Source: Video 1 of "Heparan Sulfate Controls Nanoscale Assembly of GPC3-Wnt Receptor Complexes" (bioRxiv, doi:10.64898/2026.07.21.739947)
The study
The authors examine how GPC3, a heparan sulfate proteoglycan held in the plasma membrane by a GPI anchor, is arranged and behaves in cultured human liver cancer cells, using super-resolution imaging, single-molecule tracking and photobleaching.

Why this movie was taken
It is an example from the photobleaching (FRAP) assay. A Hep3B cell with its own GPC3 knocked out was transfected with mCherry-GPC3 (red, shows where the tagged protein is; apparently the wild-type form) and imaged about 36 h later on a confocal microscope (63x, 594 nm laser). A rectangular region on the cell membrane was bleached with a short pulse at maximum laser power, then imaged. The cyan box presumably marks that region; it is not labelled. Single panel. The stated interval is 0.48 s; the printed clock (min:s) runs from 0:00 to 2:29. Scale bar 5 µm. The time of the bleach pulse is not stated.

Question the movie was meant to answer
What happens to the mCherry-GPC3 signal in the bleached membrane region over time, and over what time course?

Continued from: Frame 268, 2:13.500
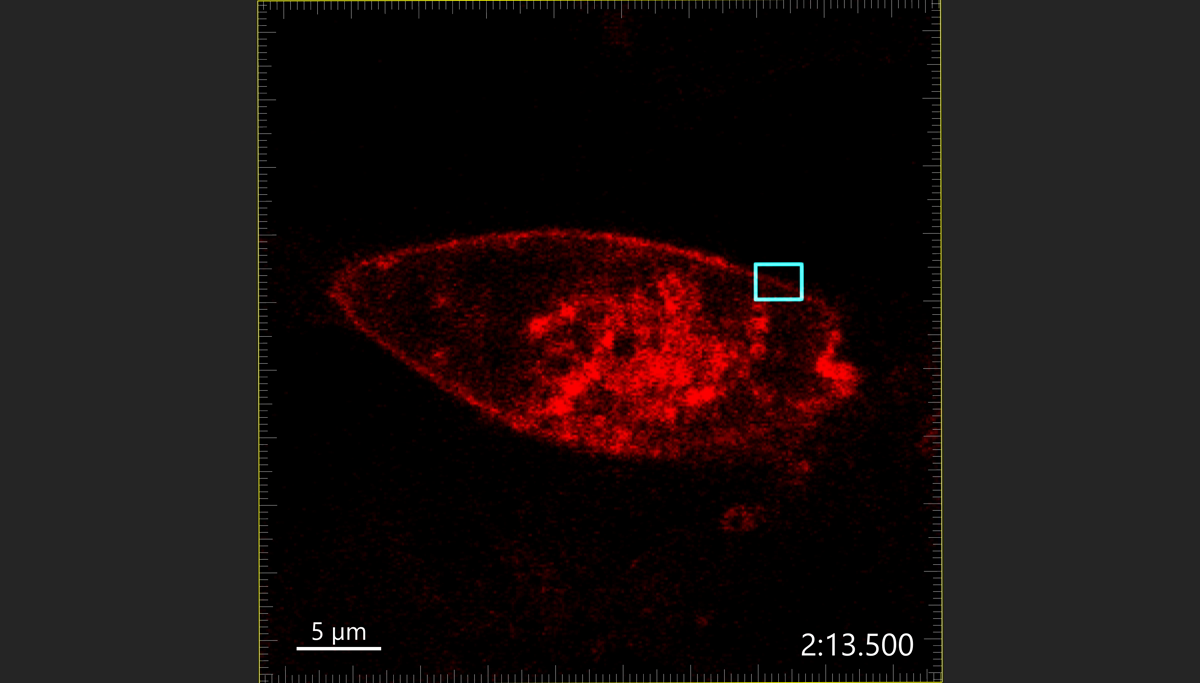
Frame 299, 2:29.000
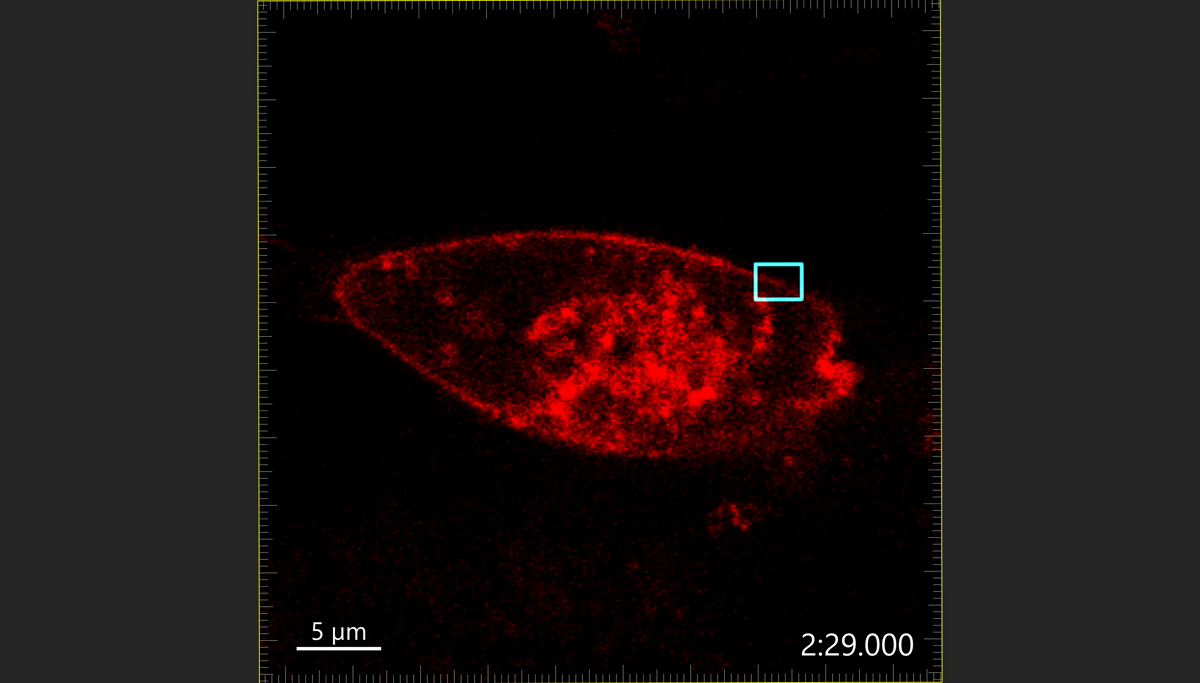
GPC3 in the bleached membrane ends the recording partly replaced. Nearly two and a half minutes after the pulse the line has regained about two-fifths of what it lost and stands at not quite 60% of its starting strength, level for about the last minute. Most of that return came in the first half minute, and its overall course has a half-time of roughly 25 s, so this membrane contains a substantial mobile GPC3 population. The rest of the deficit could be GPC3 that is held or confined. The whole time course fits a mobile share plus a held one better than slow diffusion of all molecules, but it rests on a single pre-bleach image and a moving edge.

The GPC3-bearing patches near the box rearrange into a column. Its top patch lies about 1.5 µm beneath the membrane and its brightest member about 2.7 µm, so the sideways move did not continue and no fusion is visible.

The cell's far tip becomes blunter and draws in only slightly, by about 0.2 µm, with faint strands outside it that may be retraction fibres. GPC3 spots also appear just inside this tip, possibly endosomes, or folded membrane entering focus.

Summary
GPC3 sits in the outer leaflet of the plasma membrane on a GPI anchor, so a bleached stretch can regain fluorescence only by lateral movement of unbleached molecules or by vesicle delivery. At 0:00, mCherry-GPC3 outlines this Hep3B cell and fills a large internal pool, probably ER, Golgi and endosomes. By 0.5 s the pulse has cut the line in roughly 3 µm of membrane to about a third of its strength. The line then brightens along its whole length: about a sixth of the loss is regained by 0:10, nearly a third by 0:27, about two-fifths by 1:02–1:26, and it is level from about 1:30 to 2:29. Unbleached membrane stays constant, so this is real exchange and not fading or gain drift. A substantial part of the GPC3 is therefore mobile, though slower here than a simple GPI-anchored protein (about 1.2 µm²/s in COS-7 cells, PMC3325267); the rest may be held by chains, clusters or partners, or move very slowly. A carrier approaches the bleached membrane from about 1:28, elongates and pulls back; no patch visibly fuses, so lateral movement is the likelier source. The far tip steadily draws in by a little over 1 µm.

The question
The bleached membrane loses most mCherry-GPC3 signal within 0.5 s and regains about two-fifths of the loss over 2.5 minutes, with a half-time of roughly 25 s. Compare 0:00 (before), 0:00.5–0:02 (loss), 0:10 and 0:27 (fast part of the return), 1:02–1:26 (slower gain) and 1:41–2:29 (level). Single frames hide this because the line is near the noise; averaging several shows it. The numbers are for the membrane line after subtracting the cell interior, from one cell with one pre-bleach image. The mean of the whole box regains more, about 70% of its loss, but partly because the edge shifts outward by almost 0.2 µm and brings more cell interior into the box. The authors' legend calls GPC3 very mobile, and their table gives a fast share of 0.19 and a slower share of 0.67 with a half-time of about 8 s. This cell agrees that much GPC3 moves, but its line recovers more slowly and less fully; the method of measuring, the moving edge or cell-to-cell variation could explain that. One cell cannot fix the held fraction.

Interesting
1. The bright mass at the cell end stays compact throughout. It could be a stable GPC3-rich domain or simply folded membrane. Confidence in persistence is high, in cause low. Test: co-image a general membrane dye and bleach the mass itself.

2. A GPC3-bearing carrier comes to about 1.7 µm from the bleached membrane (1:28–2:00), stretches into a hooked tubule, then compacts and retreats to about 2.5 µm (2:13) without visible fusion. It could be a tubulating endosome or a post-Golgi carrier, perhaps held back by cortical actin. Confidence is high for the shape change and movement in this plane, low for identity. Test: Rab5, Rab11 and Golgi markers, nocodazole, and a pH-sensitive GPC3 tag imaged in TIRF.

3. The far tip draws in, with faint strands outside it from about 1:41, and a separate GPC3-positive structure outside the cell changes from strand to beads to ring-like. These could be retraction fibres or shed vesicles carrying GPC3. Confidence is high for tip retraction, low for identity. Test: 3D imaging with membrane, actin and tetraspanin markers.

